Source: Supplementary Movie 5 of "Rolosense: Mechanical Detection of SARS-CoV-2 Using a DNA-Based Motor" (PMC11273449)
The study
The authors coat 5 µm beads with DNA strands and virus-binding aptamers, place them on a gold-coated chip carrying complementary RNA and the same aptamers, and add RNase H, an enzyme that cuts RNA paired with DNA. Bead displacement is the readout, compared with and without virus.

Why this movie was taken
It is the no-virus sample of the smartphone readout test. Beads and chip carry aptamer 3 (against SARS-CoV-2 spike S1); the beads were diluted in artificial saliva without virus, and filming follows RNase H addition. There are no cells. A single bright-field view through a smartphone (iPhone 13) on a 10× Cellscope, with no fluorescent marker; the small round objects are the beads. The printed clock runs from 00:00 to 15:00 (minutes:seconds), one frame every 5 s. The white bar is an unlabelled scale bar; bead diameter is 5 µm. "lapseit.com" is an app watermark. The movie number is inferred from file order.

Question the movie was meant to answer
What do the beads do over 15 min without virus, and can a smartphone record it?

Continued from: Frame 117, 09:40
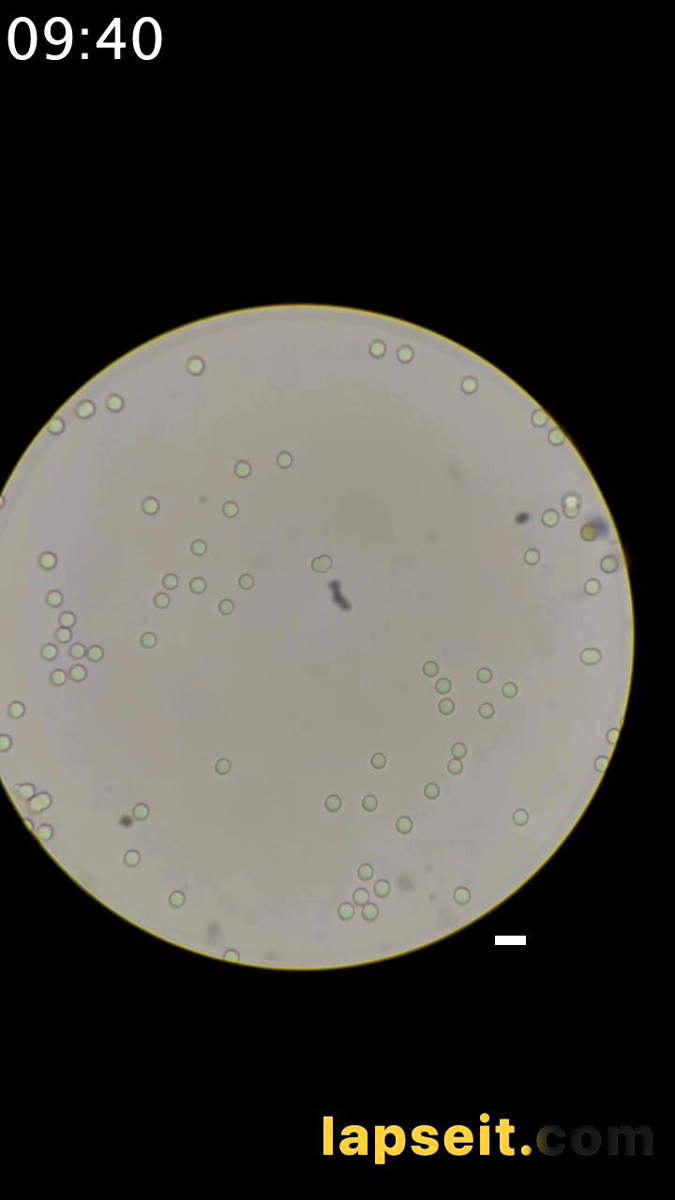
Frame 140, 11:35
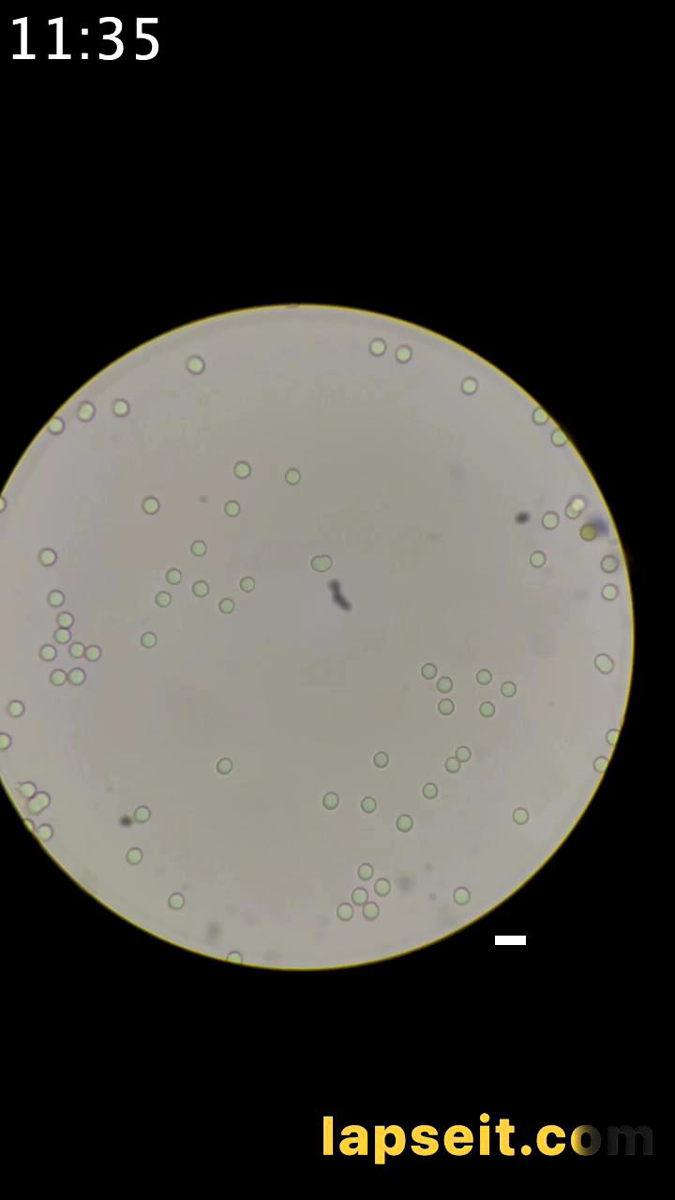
The loosest motors all travel the same general way, which points to a push they share rather than to each bead's own burnt track. A single bead in the upper field, which had paused, moves about 5-6 µm, first quickly toward the lower field by about 10:20, then sideways. The inner bead near the right edge covers a similar distance outward, reversing its recent retreat. The elongated particle tilts and creeps another 4-5 µm outward, bringing this run to some 14 µm since 05:50, nearly three times its expected thermal wander.

Beads at the upper left, upper right and in the stacked pair near the right edge each shift about 2-3 µm in that direction too. Burnt-bridge rolling should send different beads different ways, so a common bias is the simpler reading. In a related enzyme-free assay, tilting the stage by less than 1° made 5 µm beads drift together (PMC12670994); a slow current would do the same. Beads held by many duplexes would hardly respond, which fits the small shifts of most neighbours. What still differs between beads is how firmly each is held.

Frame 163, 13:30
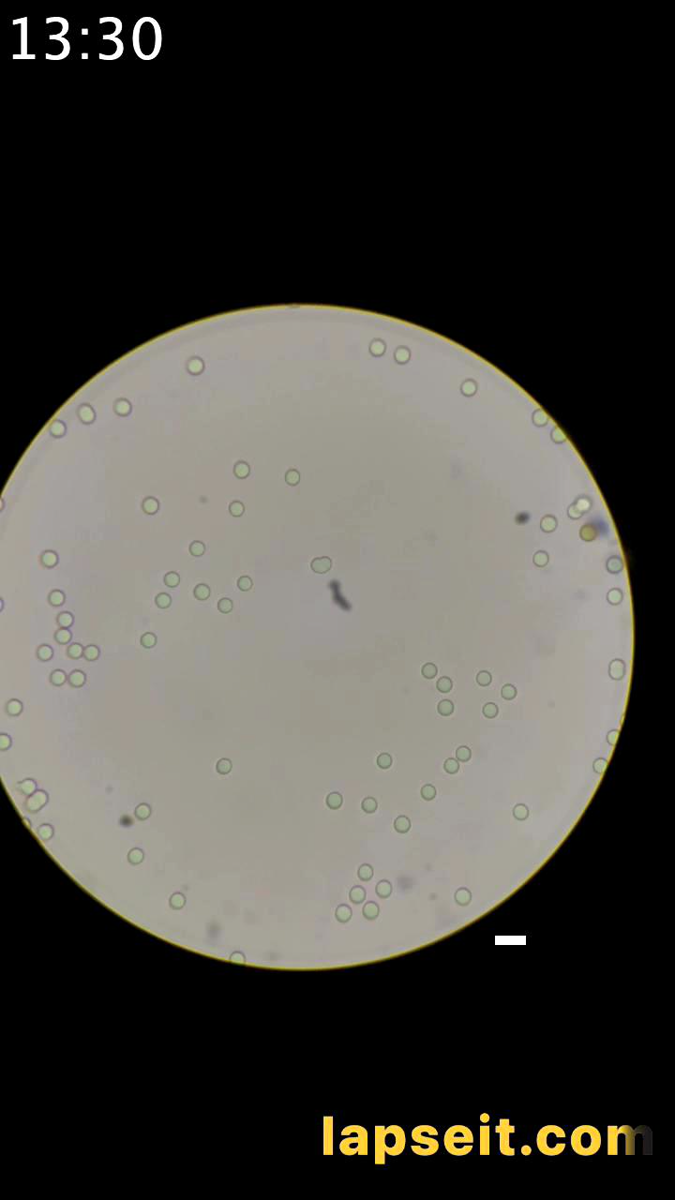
The elongated particle near the right edge keeps making its long excursion while most motors creep about 1 µm or less, so at 13:30 mobility still belongs to a loose few. It drifts about 1.5 µm until 12:30, then slides roughly 3-4 µm outward and turns its axis closer to vertical. The run since 05:50 now totals about 19 µm, some three times what its own jitter would typically give, so a steady bias is likelier than chance. Because other loose beads moved the same way earlier in this run, a slight tilt or current explains that bias at least as well as consumed RNA.

The two separated beads nearby also shift outward, by about 1.5-2 µm, as does the stacked pair's upper bead. Firmly held beads in both halves of the field show no common shift, as expected if they resist a weak push. The upper-field bead, which had just travelled 5-6 µm, now stops almost completely, moving only about 0.2 µm in 115 s. Such a sudden halt without virus suggests that it regained RNA footholds or met a sticky patch, and it shows that a single stalled bead is not proof of a spike bridge.

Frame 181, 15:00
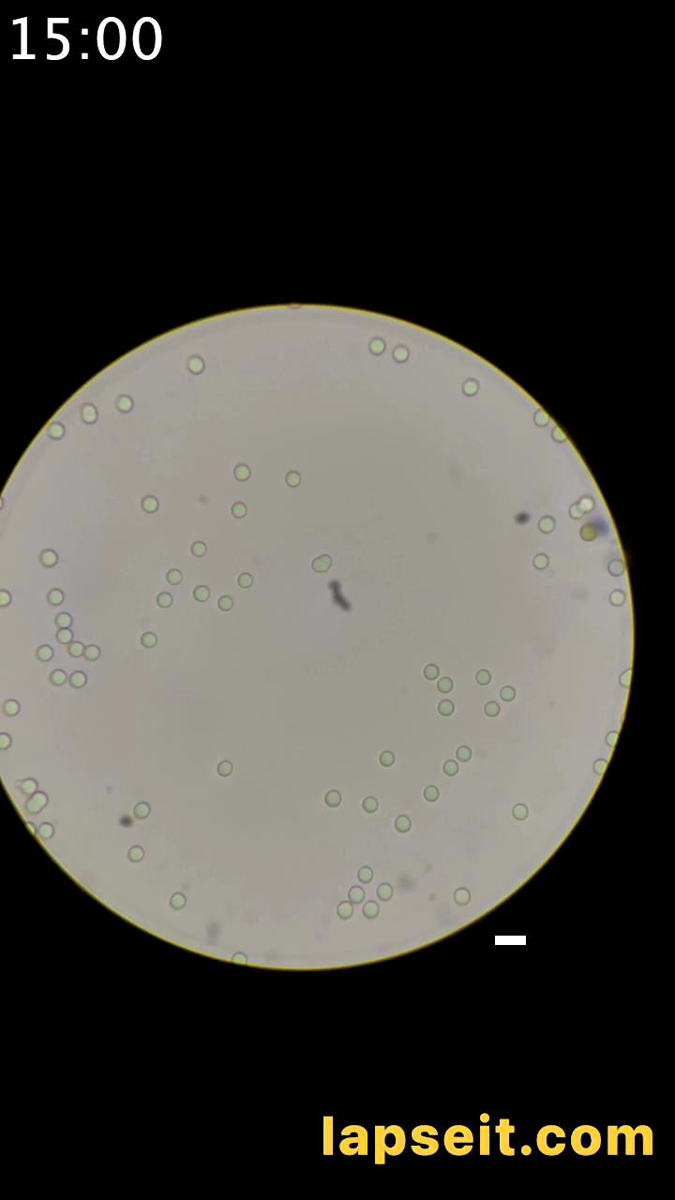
The elongated particle near the right edge is still the most mobile, while the typical motor ends the film moving about 0.5 µm in 90 s. It creeps roughly another 4 µm outward and toward the lower field, until the edge of view cuts it off. Its run since 05:50 reaches some 22 µm, so a bias is likelier than chance, and a shared push remains at least as good a cause as consumed RNA.

The two beads beside it shift up to about 1 µm, while one left-edge bead moves roughly 2 µm inward and others shift about 1 µm in various directions, so any push is now too weak to align them. The central elongated particle turns its axis slightly, almost in place, probably pivoting on remaining links.

Over the whole film most beads have not merely wobbled about fixed points: 48 of 59 finish at least 1 µm from where they started, typically 2-3 µm, and displacement kept growing with time. Slow multivalent rolling would do this, as would diffusion through links that break and re-form. The phone resolves such motion, but uneven mobility without virus means a stall should be judged across many beads, against this control.

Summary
Each bead is a DNA-powered motor. Its many DNA strands pair with RNA on the chip, RNase H cuts the paired RNA, and freed strands can bind intact RNA alongside, which in related motors drives biased rolling. Without virus, no spike bridges should act as a brake.

Most of the population creeps throughout. The typical pace is about 0.4 µm per minute from the first minute to the last, so no progressive release shows. Of 59 tracked particles, 48 finish at least 1 µm from their start and the median is 2.4 µm; eleven stay within 1 µm. Displacement keeps growing with time, so most beads are slowed rather than pinned, though a free 5 µm bead in watery medium should wander roughly 10 µm in 15 min.

A few looser beads travel farther. A touching pair separated at 01:55, and its inner bead finished about 10 µm away. A bead in the upper field finished about 11 µm away, mostly moving between 06:00 and 11:35, then stopped. An elongated particle near the right edge, probably a partly fused or misshapen bead, wandered back and forth until 05:50, then ran outward, leaving view near 15:00 about 20 µm from its start.

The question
The movie answers this partly. The smartphone part is clear: it resolves single beads throughout, and comparing 00:00, 05:40, 09:40 and 15:00 reveals displacements of a micrometre or more. Without virus most beads move, but unevenly: five travel more than 5 µm, about half shift 2-4 µm, and some barely move, including a bead near the top that ends within 0.1 µm, which excludes stage drift. In a companion smartphone film, presumably the virus sample, thirteen particles shift about 0.8 µm in unison and hardly move relative to one another, so the contrast in mobility is plain.

The movie does not show that RNase H drives the motion. The typical bead is slower than the 1 µm per minute or more reported for such motors (PMC11273450). From 05:50 on, all eight beads with net shifts above 3 µm went outward to the same side and toward the lower field, which suggests a slight tilt or current acting on loose beads; tilts below 1° bias similar beads (PMC12670994). A no-enzyme control on a levelled chip is needed.

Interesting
First, mobility differs greatly between beads of similar shape. The central elongated particle mainly turns in place, while the right-edge one jitters and turns about as fast as a free particle would, so the number of remaining links or local sticking probably sets mobility. I am confident of the difference, not its cause. Fluorescent RNA imaging could map density and depletion tracks; beads with varied DNA loading would test the rest.

Second, a bead at the lower-left edge carries a fleck that swings round its rim, mostly between 03:20 and 08:00, while the bead shifts a few micrometres. The fleck never crosses the bead's face in the sampled frames, so this bead swivels, and simple rolling is not seen. The swivel is clear; whether others roll is unknown. Beads with a deliberate mark would show rolling directly.

Third, the upper-field bead alternates between pauses and runs and halts for the last three minutes, as if losing and regaining footholds. I am moderately sure of the pattern, but diffusion on few links could mimic it. Comparing pause lengths on RNA with those on uncuttable DNA would help, with passive tracer beads to detect flow.

